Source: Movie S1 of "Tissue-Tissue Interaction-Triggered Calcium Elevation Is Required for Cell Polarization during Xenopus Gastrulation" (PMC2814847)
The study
The authors culture pieces of Xenopus laevis embryonic tissue side by side on fibronectin-coated glass and ask how contact between tissues relates to calcium inside the cells and to cell polarity during gastrulation.

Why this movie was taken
It is the heterogeneous conjugation, pairing two different tissues. Right: an animal cap made into chordamesoderm by nodal mRNA (150 pg), carrying the calcium sensor G-CaMP 4.1 (green in the cell interior, brighter when calcium rises) and membrane RFP (red outlines). Left: ectoderm (animal cap without nodal), with cell membranes marked by GFP; its green is a tissue label, not a calcium readout. Caps were cut at stage 9 and mounted with a narrow gap so that the timing of attachment could be observed. No drug is mentioned for this movie. The matching figure series was taken every 40 s; the movie's own interval is not stated, and no clock or scale bar is visible in the frames supplied.

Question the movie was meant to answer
Does calcium in the chordamesodermal cells change over the recording when a different tissue is placed beside them, and if so, when and in which cells?

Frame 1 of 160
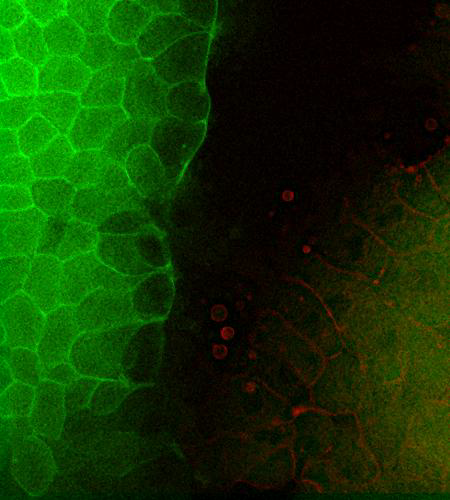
Two pieces of embryonic tissue face each other across a gap, and the experiment asks whether meeting a different tissue changes calcium in the chordamesoderm. Nodal has diverted this animal cap from its ectodermal fate. In the embryo, chordamesoderm lies next to other tissues while its cells polarise and intercalate, lengthening the axis and forming the notochord. Resting cells keep cytosolic calcium low, and release from the ER or entry across the plasma membrane can raise it quickly. G-CaMP brightens when calcium binds its calmodulin domain, whereas the ectoderm's GFP only marks that tissue.

At the start, the tissues appear largely unjoined. Ectodermal cells form a cohesive, polygonal sheet with a smooth free edge along much of the gap. Chordamesodermal cells have a looser, irregular margin, outlined by membrane RFP; small RFP-ringed spheres in the gap are probably blebs or fragments shed after cutting. The gap narrows along the margin, so contact may begin there, although faint, out-of-focus edges leave that uncertain.

No chordamesodermal cell stands out as a calcium transient. G-CaMP is diffuse, dim at the margin and stronger deeper in the explant, a gradient that tissue thickness or focus could produce. This is the baseline for judging later rises in individual cells.

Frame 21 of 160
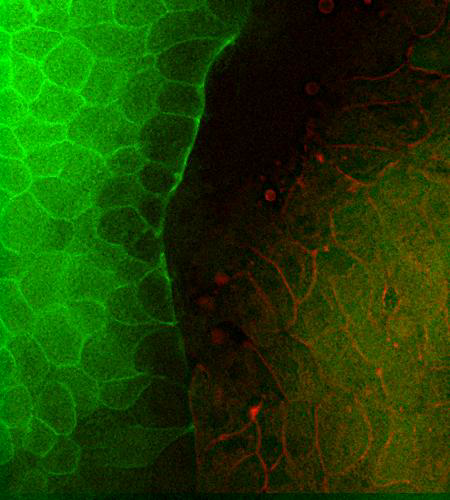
The chordamesoderm already fires calcium transients while most of the gap is still open. At frame 9, for one frame, G-CaMP rises by about two-thirds across the whole front, from the widest part of the gap to the cells nearest the ectoderm and several rows behind. Only one front patch is still bright at frame 10. The flash fills broad, finger-like processes reaching into the gap that are otherwise too dim to see, so these leading cells crawl with large protrusions, probably gripping fibronectin through integrins. A second, smaller group brightens behind the front at frame 17, beside the open gap. Most responding cells face empty glass, so touching the ectoderm is not required; stretch during spreading, or recovery from cutting, could trigger ER release.

The front meanwhile closes most of the gap toward an ectoderm whose edge advances little. Where the gap was narrowest, by about frame 18 a chordamesodermal membrane lies almost flush against the ectodermal edge and remains there, although apposition does not prove adhesion.

The ectoderm tidies its border. Cells flanking a notch draw together, small cells fill it, and the GFP-marked edge becomes continuous and smoother. A contractile actomyosin cable could do this, as in other embryonic epithelial wounds, but actin is not labelled.

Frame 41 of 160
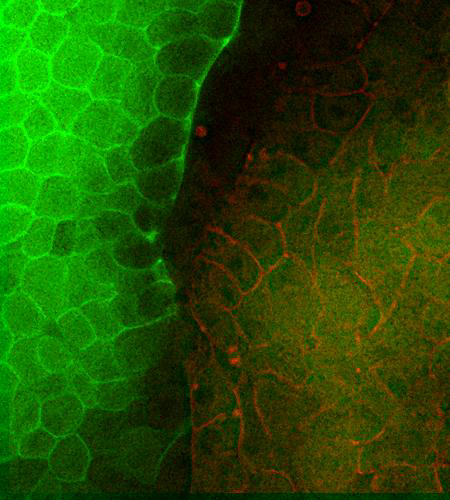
The chordamesoderm keeps spreading, and its front cells fire small, one-frame calcium transients as they go. At frame 29 a row of cells bordering the remaining gap brightens in G-CaMP, and at frame 35 a weaker group does so in the same region, while still facing open glass. At frames 37 and 39 the activity is at the newly formed contact: a front cell beside the ectoderm and a separate group farther along, then another group at the margin. Each rise fades by the next frame, so the pulses are brief and local. They occur both before and after apposition, which points to the leading cells' own spreading or stretch as a possible trigger besides the ectoderm.

The contact front lengthens, leaving an obvious gap only farther along the margin. Behind it, a lens-shaped opening between chordamesodermal cells narrows, and by about frame 31 cell borders meet there. The cells probably seal it by extending their cadherin contacts, though a focus shift could also hide it.

The ectoderm responds unevenly. Its free edge stays smooth and strongly GFP-marked where the gap remains, but near the approaching tissue the border becomes scalloped from about frame 28. Local contraction with weakened adhesion could cause this, as could pushing from the chordamesoderm.

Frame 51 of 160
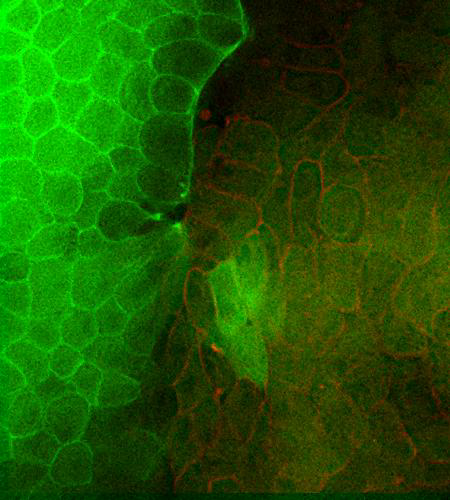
The chordamesoderm produces its clearest local calcium transient so far. After a faint rise behind the front at frame 45, a cluster of neighbouring cells brightens in G-CaMP at frame 51, having been at baseline at frame 50, with fainter signal in cells beside it. The signal fills cell bodies and stops sharply at some RFP-marked borders, so it is a rise in cytosolic calcium, not the focus-dependent glow of the deeper tissue. The cluster lies just behind the front, while the RFP-outlined cell between it and the ectoderm stays dim; direct contact therefore does not mark out these responding cells. Calcium or IP3 passing through gap junctions, or shared mechanical stretch, could recruit them together. In other work, calcium transients have been linked to mesodermal convergent extension in Xenopus (PMC12274442).

Just beforehand, the tissues meet more closely. From about frame 46, an ectodermal edge cell elongates toward the chordamesoderm, and by frame 51 several borders fan toward a GFP-rich point at the junction. This suggests that adhesion is transmitting tension. The transient follows this tightening, but smaller pulses came before it, so it cannot show that contact caused it.

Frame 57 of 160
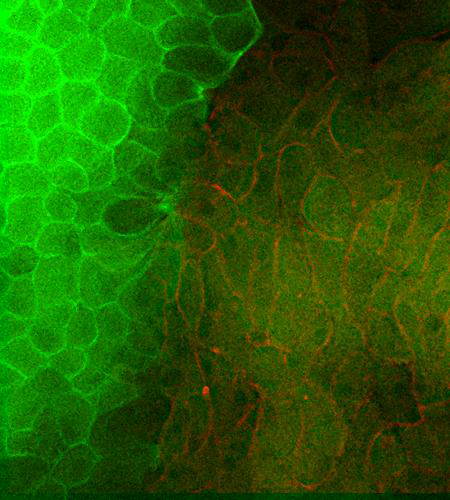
The responding chordamesodermal cells clear their calcium quickly: the cluster that was bright in G-CaMP at frame 51 is back near its neighbours' level by frame 52. Nearby RFP-marked borders stay visible, so focus loss is an unlikely explanation. Pumps returning calcium to the ER or out of the cell, probably SERCA and PMCA, would end such a pulse. No further distinct transient follows through frame 57, so closer contact does not hold calcium high; the signal is brief and local, like the earlier pulses.

Contact itself keeps advancing. The small opening beside the elongated ectodermal cell narrows and is nearly sealed by frame 57, with GFP-marked borders still converging there, which strengthens the case for adhesion under tension. From about frame 54, the smooth ectodermal edge above this point loses its sharp outline as chordamesodermal cells close in, leaving the remaining free edge shorter. The tissues seem to be zipping together, possibly overlapping, since the ectodermal borders there blur. Whether the pulse helped drive this remains unresolved.

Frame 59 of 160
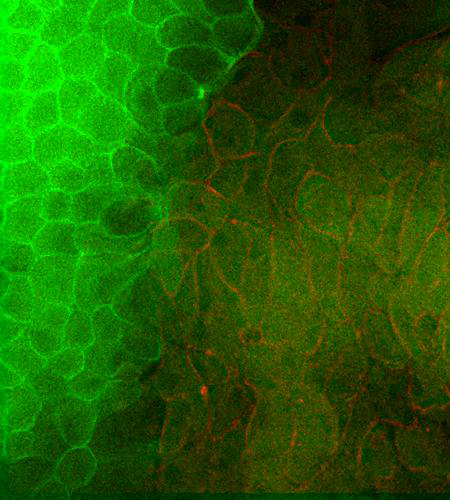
The chordamesoderm fires a much larger calcium transient, this time at the junction with the ectoderm. In frame 58 about ten cells brighten in G-CaMP, fanning out from the point where the ectodermal borders converge. They include front cells touching the ectoderm and neighbours one or two rows back, while deeper cells stay at baseline. Contacting cells had flashed singly or in small groups before; now many respond together, about twice the area of the frame-51 cluster.

Onset falls within one frame, so the origin and direction of spread are unresolved. Local stretch at the junction, or an ectodermal signal triggering ER release, could start it, with gap junctions probably recruiting neighbours. Most cells clear by frame 59. A faint glow persists in front cells at the junction, through slower clearance or overlapping ectodermal GFP.

By then those front cells have shifted slightly toward the ectoderm and the GFP-rich point is less compact, suggesting rearrangement under altered tension. Calcium-triggered actomyosin contraction could contribute, but the order alone does not prove it.

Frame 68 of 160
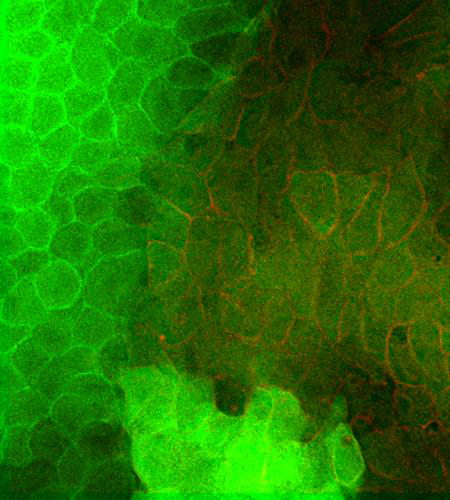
The chordamesoderm fires its strongest calcium transient so far, in a different part of the contact zone. G-CaMP shows no comparable flash in the frames between, then at frame 68 a large block of adjoining cells lights up together to nearly three times its baseline, from the ectodermal border to several rows deep. The strongest signal lies well behind the front, beside the field edge, so the wave may have begun deeper or out of view; onset within one frame hides its direction. Gap junctions or a diffusing signal such as ATP could recruit so many cells. The dark pocket left inside is probably the RFP-lined opening that had been shrinking since frame 61.

A dark cleft between the tissues beside this block had narrowed by frame 67, so local contact precedes this transient, without proving cause. At the earlier junction, the GFP-rich point persists through frame 63, then disperses by frame 65, and the stretched ectodermal cells become more polygonal. Tension there has probably relaxed, or cells have rearranged out of focus.

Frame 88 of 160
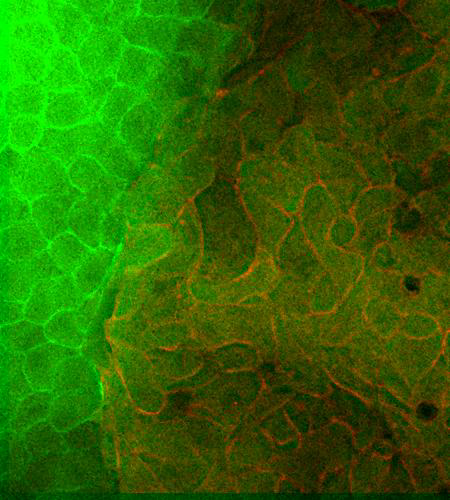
The chordamesoderm clears its strongest calcium pulse within one frame and then fires only smaller, local ones. G-CaMP in the block is back at baseline by frame 69. At frame 82 front cells beside the ectoderm in the same part of the contact brighten, with a fainter remnant at frame 83, and at frame 88 a few front cells light up at a different stretch of the border, one of them a rounded, RFP-outlined cell. Calcium here is pulsatile and keeps recurring at the contact, while the movements continue between pulses.

The RFP-lined pocket was not simply closing, as I had suggested: it widens until about frames 75–78, then flattens and is nearly shut by frame 88 as nearby borders lengthen and slant. A second dim, RFP-bounded area deeper in the tissue enlarges instead, either an opening or a weakly labelled cell. Cells are probably exchanging neighbours under tension.

The tissue border meanwhile becomes smoother and sharper as chordamesoderm advances beside the ectoderm. Dark clefts open along it from about frame 75 and shift position, so contact is not simple zipping. Eph–ephrin repulsion, which separates mesoderm from ectoderm in Xenopus embryos (PMC5537356), could do this; uneven pulling or changing overlap could too.

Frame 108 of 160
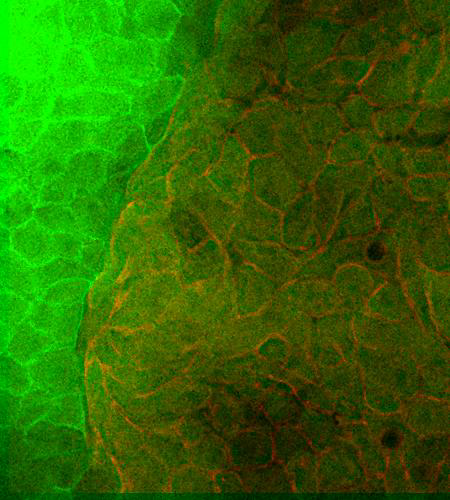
The chordamesoderm fires three calcium transients in different places while it steadily spreads. At frame 95 front cells between the contact and the dim area glow in G-CaMP, and at frame 97 a few front cells farther along the border do so. At frame 101 a much larger group brightens along the upper field edge to about twice its baseline. It reaches from near the ectoderm to far deeper in the tissue, stops sharply at RFP-marked borders and spares some cells between. Only a small remnant is bright at frame 102 and calcium has cleared by frame 103. Cells far from the interface take part, so direct contact is not required in each responder; gap-junctional or paracrine relay could recruit them, or they may be independently active.

Movement shows no lasting jump with these pulses. Two dark spots in the chordamesoderm shift toward the ectoderm and move about half as far apart again along the border, suggesting that the tissue stretches along it. Front borders lengthen and converge on the interface, the ectodermal edge retreats, and some ectodermal cells appear elongated. The dim area that had enlarged now shrinks, consistent with an opening closing, although focus could contribute.

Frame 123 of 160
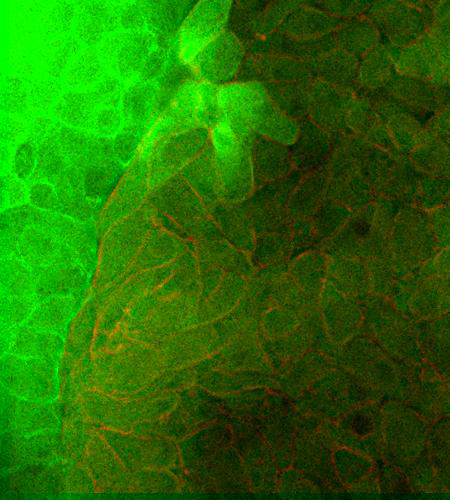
The chordamesoderm fires a new calcium transient at a stretch of contact that had been quiet since at least frame 108. At frame 121 these cells are near baseline; by frame 123 a rosette-like group of roughly seven has brightened in G-CaMP, from the ectodermal border to one or two rows back, while an oval cell among them stays dim. Signal is uneven within some cells: those on opposite sides of the rosette are brightest at the ends facing its centre and fade outward. This is the first hint of direction, probably a wave spreading from the shared junctions, although cell thickness could contribute. Local ER release relayed through gap junctions would fit.

Beforehand, front cells stretch along the advancing border as the ectoderm retreats, and a dark cleft opens between the tissues by frames 118–121. The pulse therefore follows shear or partial separation here, rather than tightening contact, making stretch a plausible trigger. The chordamesodermal opening narrows to a slit, and the two dark spots keep moving toward the ectoderm and slightly apart, so spreading continues without calcium flashes.

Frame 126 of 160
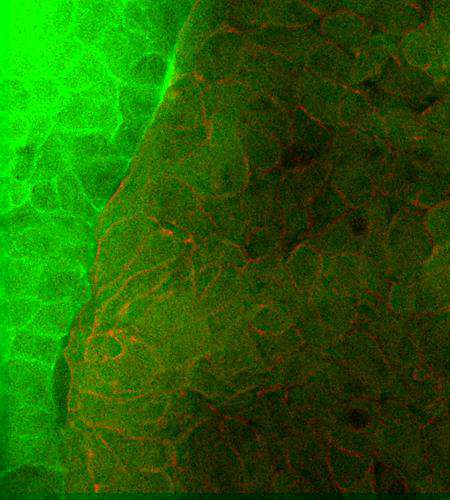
The chordamesoderm ends this calcium pulse within about two frames. By frame 124 the rosette's centre, brightest in G-CaMP at frame 123, has dimmed most. Two neighbouring cells on the side away from the ectoderm keep a moderate, more even signal, and one of them had been weaker before. Calcium thus seems to have evened out within cells and reached a neighbour late, supporting outward spread from the shared junctions, before pumps restored near-baseline levels by frames 125–126.

The contact changes as calcium falls. The dark cleft beside the rosette closes by frame 124, and the ectodermal edge there becomes a straight, GFP-rich line that persists. RFP-marked borders at the rosette's centre become a clearer line, so cells may be rearranging. Calcium-triggered actomyosin contraction could tighten this boundary, though renewed spreading or a focus change could too.

Farther along, a lens-shaped cleft opens by frames 125–126 without a calcium flash, so separation alone does not reliably trigger one, at least not immediately.

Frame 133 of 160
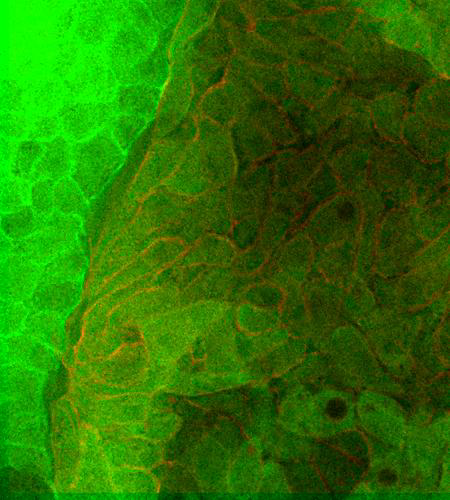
The chordamesoderm fires its most widespread calcium transient so far, after smaller rises deep in the tissue. At frame 127 a band of deep cells along the upper field edge brightens in G-CaMP for one frame, and patches near the same corner flicker at frames 131–132. At frame 133 two separated groups are bright: one runs from front cells by the ectoderm to cells far behind, the other fills the far upper corner. Much of the tissue between them stays dim, as does an RFP-outlined cell among the responders. Separate initiation sites, or a relay outside the view, could explain this; onset in the lower group is too fast to show direction. The deep rises at 127 and 131–132 show that cells remote from the ectoderm can start on their own or from beyond the field. One dark spot sits inside a responding cell, so it is probably a nucleus or inclusion that excludes the sensor.

Beforehand, front cells elongate and their borders converge on the ectoderm. The lower cleft shrinks as chordamesoderm advances. Higher up, the straight GFP-rich edge fades from about frame 127 and a dim band widens beside the ectoderm, so the earlier tightening was temporary. Shear remains a plausible trigger near the contact, but not obviously for the remote group.

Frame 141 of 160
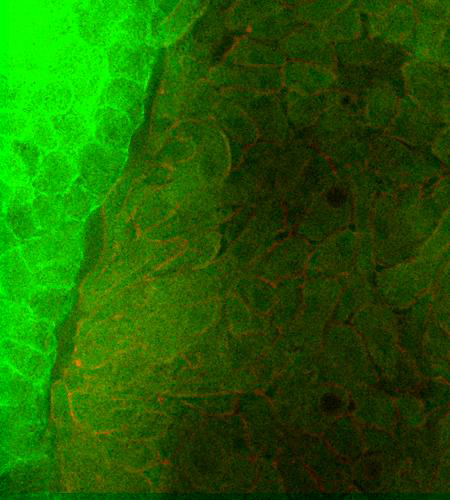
The chordamesoderm completes this calcium pulse in sequence, then stays quiet while it separates from the ectoderm. The remote upper group has mostly dimmed at frame 134, when G-CaMP in the group by the contact peaks, so the two ran on different clocks, which favours separate initiation sites. Within the contact group, a rounded RFP-ringed cell at the deep end lights up late and is brightest on the side facing its active neighbours. Calcium or IP3 was therefore probably relayed away from the ectoderm there, perhaps through gap junctions. The RFP-outlined cell that stayed dim never joins, so coupling is selective or some cells are refractory. Pumps have restored baseline in the contact group by frame 135, within one frame of the peak, with only a small patch left in the remote corner.

As calcium peaks and falls, the ectodermal edge briefly sharpens into a GFP-rich line, most clearly at frames 134–135, as it did after the rosette's pulse, then fades. Calcium-triggered contraction could tighten the boundary for a few frames, although contact and focus could change it too. Clefts then lengthen: by frame 141 dark gaps line much of the boundary, with the ectodermal edge rounded and scalloped. Eph–ephrin repulsion or lost adhesion would fit. No new transient accompanies this opening, again suggesting that separation alone is insufficient.

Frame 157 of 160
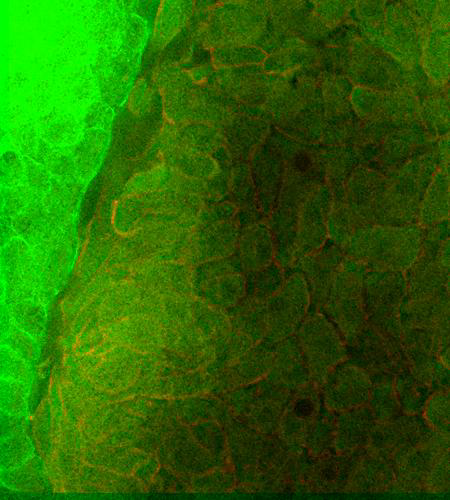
The chordamesoderm keeps spreading and stretching with almost no calcium activity. One exception is frame 150, when a single narrow, irregular cell several rows behind the front brightens sharply in G-CaMP and is dark again at frame 151. Its neighbours do not join, so a calcium rise here need not be relayed. The broad front glow stays roughly in place as cells move through it, so it is probably background, not sustained calcium.

The two dark spots move toward the ectoderm and end about one-fifth farther apart along the border, so the tissue is still extending in that direction. Near the lower contact, RFP-outlined borders gather into a fan converging close to the ectoderm, from about frame 144 onward. Front cells are probably elongating under traction or shared tension there.

The boundary is remodelled rather than simply opening. Clefts shift and partly narrow by frame 152, while farther up a dim, RFP-bounded area widens from about frame 149, perhaps a gap or a weakly labelled cell. Beside it, short stretches of the ectodermal edge become smoother and GFP-rich by frame 157, but the edge as a whole still bends around dark clefts. Cortical tension could smooth those stretches without a large multicellular pulse.

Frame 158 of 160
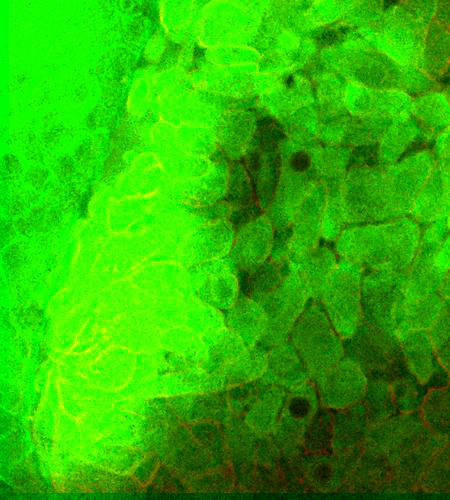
The chordamesoderm ends its quiet period with the broadest calcium transient yet. G-CaMP brightens in one frame over almost all the visible tissue, not only along the contact. Front cells become bright enough to saturate, and most deep cells, as far as the field edge, rise two- to threefold. Because the front already carried a standing glow and is saturated, its greater brightness does not show a larger calcium rise there. The response still follows cell outlines: elongated cells beside the upper dark spot, and some at the lower field edge, rise much less, and gaps between cells stay dark. A whole-tissue response fits a relay through gap junctions or a diffusing signal such as ATP, which other work shows acting through P2Y2 receptors in Xenopus embryonic epithelia (PMC12516192). Single-frame onset leaves its origin unproven. Ectodermal signal also rises somewhat, which GFP cannot do for calcium, so scattered light adds to the apparent size.

Front cells had gathered into a fan and clefts had opened beforehand, so accumulated stretch is a plausible trigger. Many deep cells also move toward the ectoderm by about twice their usual step, so contraction or a surge of spreading may accompany the pulse. The ectoderm's edge blurs in the glare and cannot be judged.

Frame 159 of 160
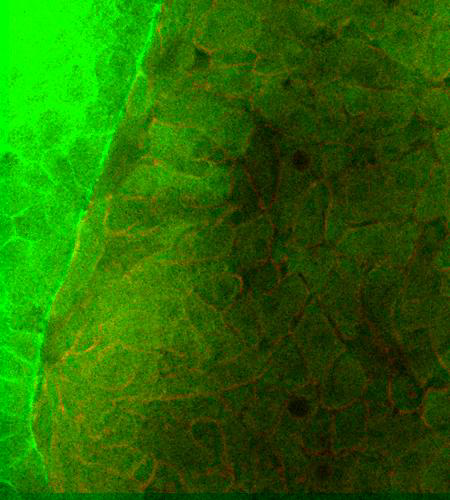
The chordamesoderm clears its broadest calcium transient within one frame. G-CaMP falls across the tissue, leaving only a faint excess in some front cells, including a patch beside the upper contact that ends at a cell border. Those cells may pump calcium out more slowly, although the persistent front glow contributes. Such synchronous recovery, probably through SERCA and PMCA, confirms another brief pulse, not a lasting calcium response to the ectoderm. Deep cells return close to their earlier level, while their RFP-marked borders keep much the same arrangement as at the peak, so the deep rise was real and not a focal shift.

The contact, in contrast, has changed. Clefts that bent the border before the pulse are largely closed, and the ectodermal edge is now one straight, strongly GFP-marked line along most of its length, with the fan of RFP-marked borders still converging on it. The deep cells' forward step has not recoiled. A similar tightening followed the rosette's pulse and, more weakly, the pulse at frames 133–134, which supports calcium-triggered actomyosin contraction or a surge of spreading that presses the tissues together. Neither myosin nor force is reported here, so cause remains unproven. The dim band beside the ectoderm now shows faint signal and RFP-lined profiles, so cells have probably moved into it.

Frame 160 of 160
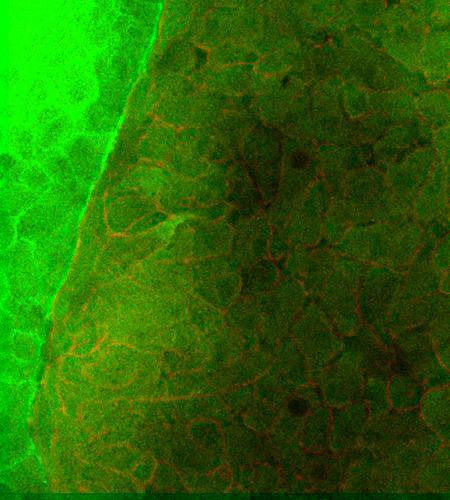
The chordamesoderm finishes clearing its broadest calcium pulse. The faint G-CaMP excess in front cells beside the upper contact falls further, consistent with pumps finishing slightly later there. A small wedge a few cells behind the front is now brighter, tapering between RFP-marked borders. It could be a local calcium rise in one narrow cell, like the single-cell flash at frame 150, or a cell process entering focus; with no later frame, I cannot tell.

Around that wedge, RFP-outlined cells look rounder and small dark gaps separate them, so they may be loosening or exchanging neighbours after the pulse, though focus could contribute. The ectoderm keeps its straight GFP-rich edge, so the tightening after the pulse lasts at least two frames, and RFP-lined profiles fill more of the dim band beside it, as expected if chordamesoderm is advancing into it.

Overall, chordamesodermal calcium rises in brief, recurring pulses, mostly shared by several cells. They begin while the gap is still open, occur often near the contact but also far from it, and become stronger and more widespread later. This movie alone cannot show that contact causes them.

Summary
Chordamesoderm spreads over fibronectin, meets the ectoderm and, while moving, shows brief, recurring calcium rises, mostly shared by groups of cells. Only frame numbers are available for timing. The tissues began largely apart; close apposition appeared by about frame 18 and extended through frame 57. G-CaMP first flashed across the front at frame 9, filling finger-like processes that reached into the open gap. Smaller pulses followed at 17, 29, 35, 37, 39 and 45, then larger ones at 51, 58 and 68. Local or deep events came at 82, 88, 95, 97, 101, 123, 127 and 131–132, a widespread one at 133–134, a single-cell flash at 150, and a nearly tissue-wide pulse at 158. Most lasted one or two frames, presumably ended by calcium pumps. Gap junctions or diffusing signals probably recruited neighbours.

The chordamesoderm kept advancing and stretching between pulses, while the ectodermal edge retreated. Clefts opened and shifted along the boundary from frame 75; after the pulse at 158 they largely closed and the ectodermal edge became straight and GFP-rich. Adhesion, cortical tension and perhaps Eph–ephrin repulsion could together shape this boundary.

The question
Partly answered. Calcium does change, in about twenty brief pulses spread over the recording. It is not absent before contact: most cells responding at 9, 17, 29 and 35 still faced the gap or lay behind it. From 37 onward many pulses include cells at the contact (37, 39, 58, 68, 82, 88, 97, 123, 133–134, 158), and the strongest and broadest (68, 133–134, 158) came after the tissues met. Deep or remote cells also fire (101, 127, 131–133, 158). Calcium returns near baseline each time, usually by the next frame or two, so the response is pulsatile. The companion recording of chordamesoderm beside chordamesoderm (Movie S2) shows fewer distinct events, about six in 142 frames, though some are just as large; shared pulses therefore do not need ectoderm, but a different neighbour may make them more frequent. One recording of each, with unstated intervals and different brightness, cannot settle this, and time in culture changes alongside contact. In earlier work, contact with ectoderm also polarised microtubule growth in such cells (PMC2223072).

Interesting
1. Responding groups have sharp limits, and some enclosed cells stay dim (123, 133), while at 150 one cell fires alone. At 123–124, signal appeared to spread outward from a rosette's centre. This could mean selective coupling or refractory cells; moderate confidence in the pattern, low in the mechanism. Test with faster volumetric imaging, a reference dye, gap-junction blockers and local IP3 uncaging.

2. Two dark spots move toward the ectoderm and separate along the border, roughly doubling their distance between frames 88 and 160, mostly without pulses. This suggests tissue extension not tightly tied to each transient; good confidence in local stretching, low in intercalation. Test by tracking cells while buffering calcium.

3. The ectodermal edge becomes straighter and GFP-rich just after three pulses: strongly after 123 and 158, weakly around 133–134. Calcium-triggered contraction or a surge of spreading may press the tissues together; moderate confidence in the sequence, low in cause, since focus and glare contribute and there are only three cases. Test with myosin reporters, calcium uncaging, laser cuts and Eph–ephrin inhibition.

